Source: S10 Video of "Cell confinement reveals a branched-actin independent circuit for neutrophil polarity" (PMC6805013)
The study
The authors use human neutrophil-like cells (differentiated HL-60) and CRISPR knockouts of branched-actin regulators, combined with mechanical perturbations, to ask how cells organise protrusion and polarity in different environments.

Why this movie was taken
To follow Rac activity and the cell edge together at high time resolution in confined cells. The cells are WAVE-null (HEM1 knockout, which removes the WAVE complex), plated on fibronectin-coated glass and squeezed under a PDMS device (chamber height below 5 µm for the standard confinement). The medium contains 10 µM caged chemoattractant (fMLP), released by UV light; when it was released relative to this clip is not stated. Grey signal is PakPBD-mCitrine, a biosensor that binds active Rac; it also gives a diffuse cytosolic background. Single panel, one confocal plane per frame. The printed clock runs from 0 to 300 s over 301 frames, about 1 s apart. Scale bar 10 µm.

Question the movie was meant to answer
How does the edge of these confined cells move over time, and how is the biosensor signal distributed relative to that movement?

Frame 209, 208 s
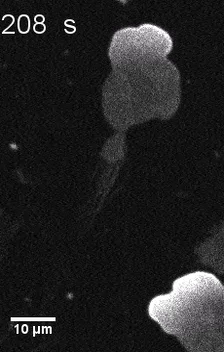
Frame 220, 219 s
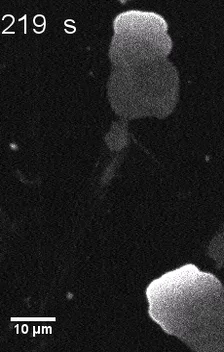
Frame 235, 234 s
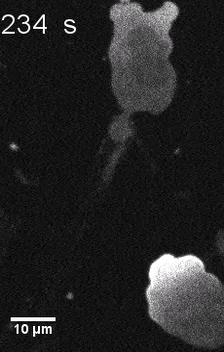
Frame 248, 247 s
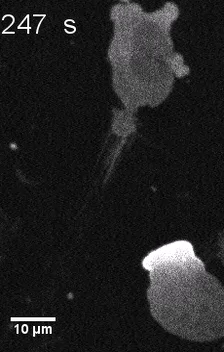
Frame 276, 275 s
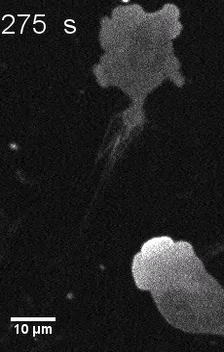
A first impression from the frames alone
Protruding edge runs to one shoulder, buds, and travels back, like a reflecting wave. Seen: in both active cells the moving edge crosses the front, forms a bud at a shoulder and then returns. In the brighter cell (about 212-247 s) a crossing takes roughly 7-8 s at about 1 µm/s; it later stalls for about 10 s and restarts elsewhere, so this is not a fixed clock. Established: circus blebs elsewhere usually circulate in one direction as cortex tears on one side and heals on the other. Inference: reversal at a shoulder suggests that cortex becomes breakable again within one crossing time, or that an excitable Rac or actin wave reflects at the border of the active zone.

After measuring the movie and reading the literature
Travelling bleb zigzags along a cell's front
In squeezed neutrophil-like cells lacking the WAVE complex, one bulge runs along the front, turns at each side and runs back; we saw this in all four such cells we measured, and it is already a central, quantified result of the source paper.

The cause of turning cannot be tested on this clip, and the stricter of two tests of the Rac-border idea failed in two of three cells. What remains is a clear movement that the source paper already reports.

In both WAVE-null cells measured here, a single bulging edge runs to one side of the front, buds there, and runs back (frames). Kymographs show an unbroken zigzag. The brighter cell turns every 8-12 s between 187 and 249 s, the growing patch moving 1.2-2.1 µm/s. The elongated cell turns 11 times between 90 and 211 s, so the behaviour starts long before the reader's first frame; there, wide swings take longer, so this is no fixed clock. The brighter cell also pauses at about 257-269 s and restarts elsewhere.

The zigzag recurs in one cell each of S11 and S9, making four of four measured cells. A wild-type cell in S12, measured with code that recovers the zigzag in the elongated cell, has a broad front with brief sideways streaks instead; a second could not be segmented. At 5 µm height (S14) stills show fingers and separate blebs, too coarsely sampled to decide.

The reader suggested cortex that can soon break again, or a Rac or actin wave that reflects. Rac does not behave like the traveller: its zone stays broad, and rim signal correlates best 3-7 s after edge movement. Sites can protrude again after about 4-5 s, compatible with rapidly breakable cortex, but cortex was not imaged here. Turns lie near the Rac border compared with random perimeter sites in three of three cells at the mid threshold, but in the elongated cell this depends on threshold and misses significance with the paper's Otsu cut (p=0.068). Compared only with sites inside the Rac zone, turning at the border stands out in the bright cell alone. So the data show a bleb kept in or beside the Rac zone; whether Rac, curvature or cortex turns it is open.

The source paper names this 'serpentine' motion, contrasts it with circus movements, and reports Rac trailing by 6 s and 169 reversals within 3% ± 7% of the Rac-zone edge against 13% ± 12% at random. S5 Fig B is the kymograph the reader asked for; Fig 6 adds F-actin, ROCK inhibition and the statistics. Fig 5, S4 Fig and the S1 Text passages read add nothing on turning. Only the pause in one border-touching cell is left, hence the low interest.

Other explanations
1) A Rac wave that itself travels and reflects: about 7%. Against, 2 of 2 cells in this clip: the rim PakPBD zone stays broad while the velocity zigzags inside it, and PakPBD correlates best 3 s (r=0.17) and 7 s (r=0.27) after edge movement. A reflecting actin wave is not tested by this. 2) Cortex age decides when a site can break again: untested without an actin label, about 30% as a contributor. Sites protrude again after a median 11.6-13.0 s and a 5th percentile of 4.2-4.6 s; the short end is limited by the 2-frame window. This fits the reader's idea that cortex is breakable within a crossing, without proving it. 3) Turning set by front curvature or narrowing, with the Rac border coinciding: about 25-30%, not separable here, and favoured by the failed in-zone tests. 4) Unrelated randomly placed blebs: excluded by continuous tracks in 3 of 3 PakPBD cells. 5) Imaging or segmentation artefact: excluded by raw frames.

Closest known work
PMC6805013 (source, opened): same movie, phenomenon, kymograph and randomisation test. Left over: only the pause and restart in one cell, and the observation that the stricter in-zone comparison is weak in 2 of 3 cells. Refs 58-59 on circus movements are known here only through the source's sentence: blebs circle the cell and occasionally reverse. PMC9337749 (bleb review, opened with a keyword search only): no match for circus, circumferential, serpentine or Graziano. Search hits not opened: PMC6705860 (actin waves in zigzag-crawling microglia; a different structure) and PMC12699424 (Dictyostelium bleb-expansion model). Searches: checks.

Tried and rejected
Measurements against: angular Rac-border distances about a moving origin gave no clustering (means 53.6 degrees against 50.9 in-zone null, and 40.4 against 49.3, p=0.61 and 0.16). I prefer perimeter distances because the origin is arbitrary and spurious reversals were included, but the choice came after that null result. Perimeter test at other thresholds: at the lowest (0.3) neither cell in this clip beat random sites (p=0.30, 0.57). In the elongated cell individual turns lay 13 and 34% from the border. Turn lists were picked by eye and the tests re-sample sites rather than rotating the zone. Automatic calls after 250 s in the bright cell and path distances in a check are contaminated and unused. The first wild-type kymograph was too insensitive to slow fronts and was replaced by; the right wild-type cell's segmentation failed.

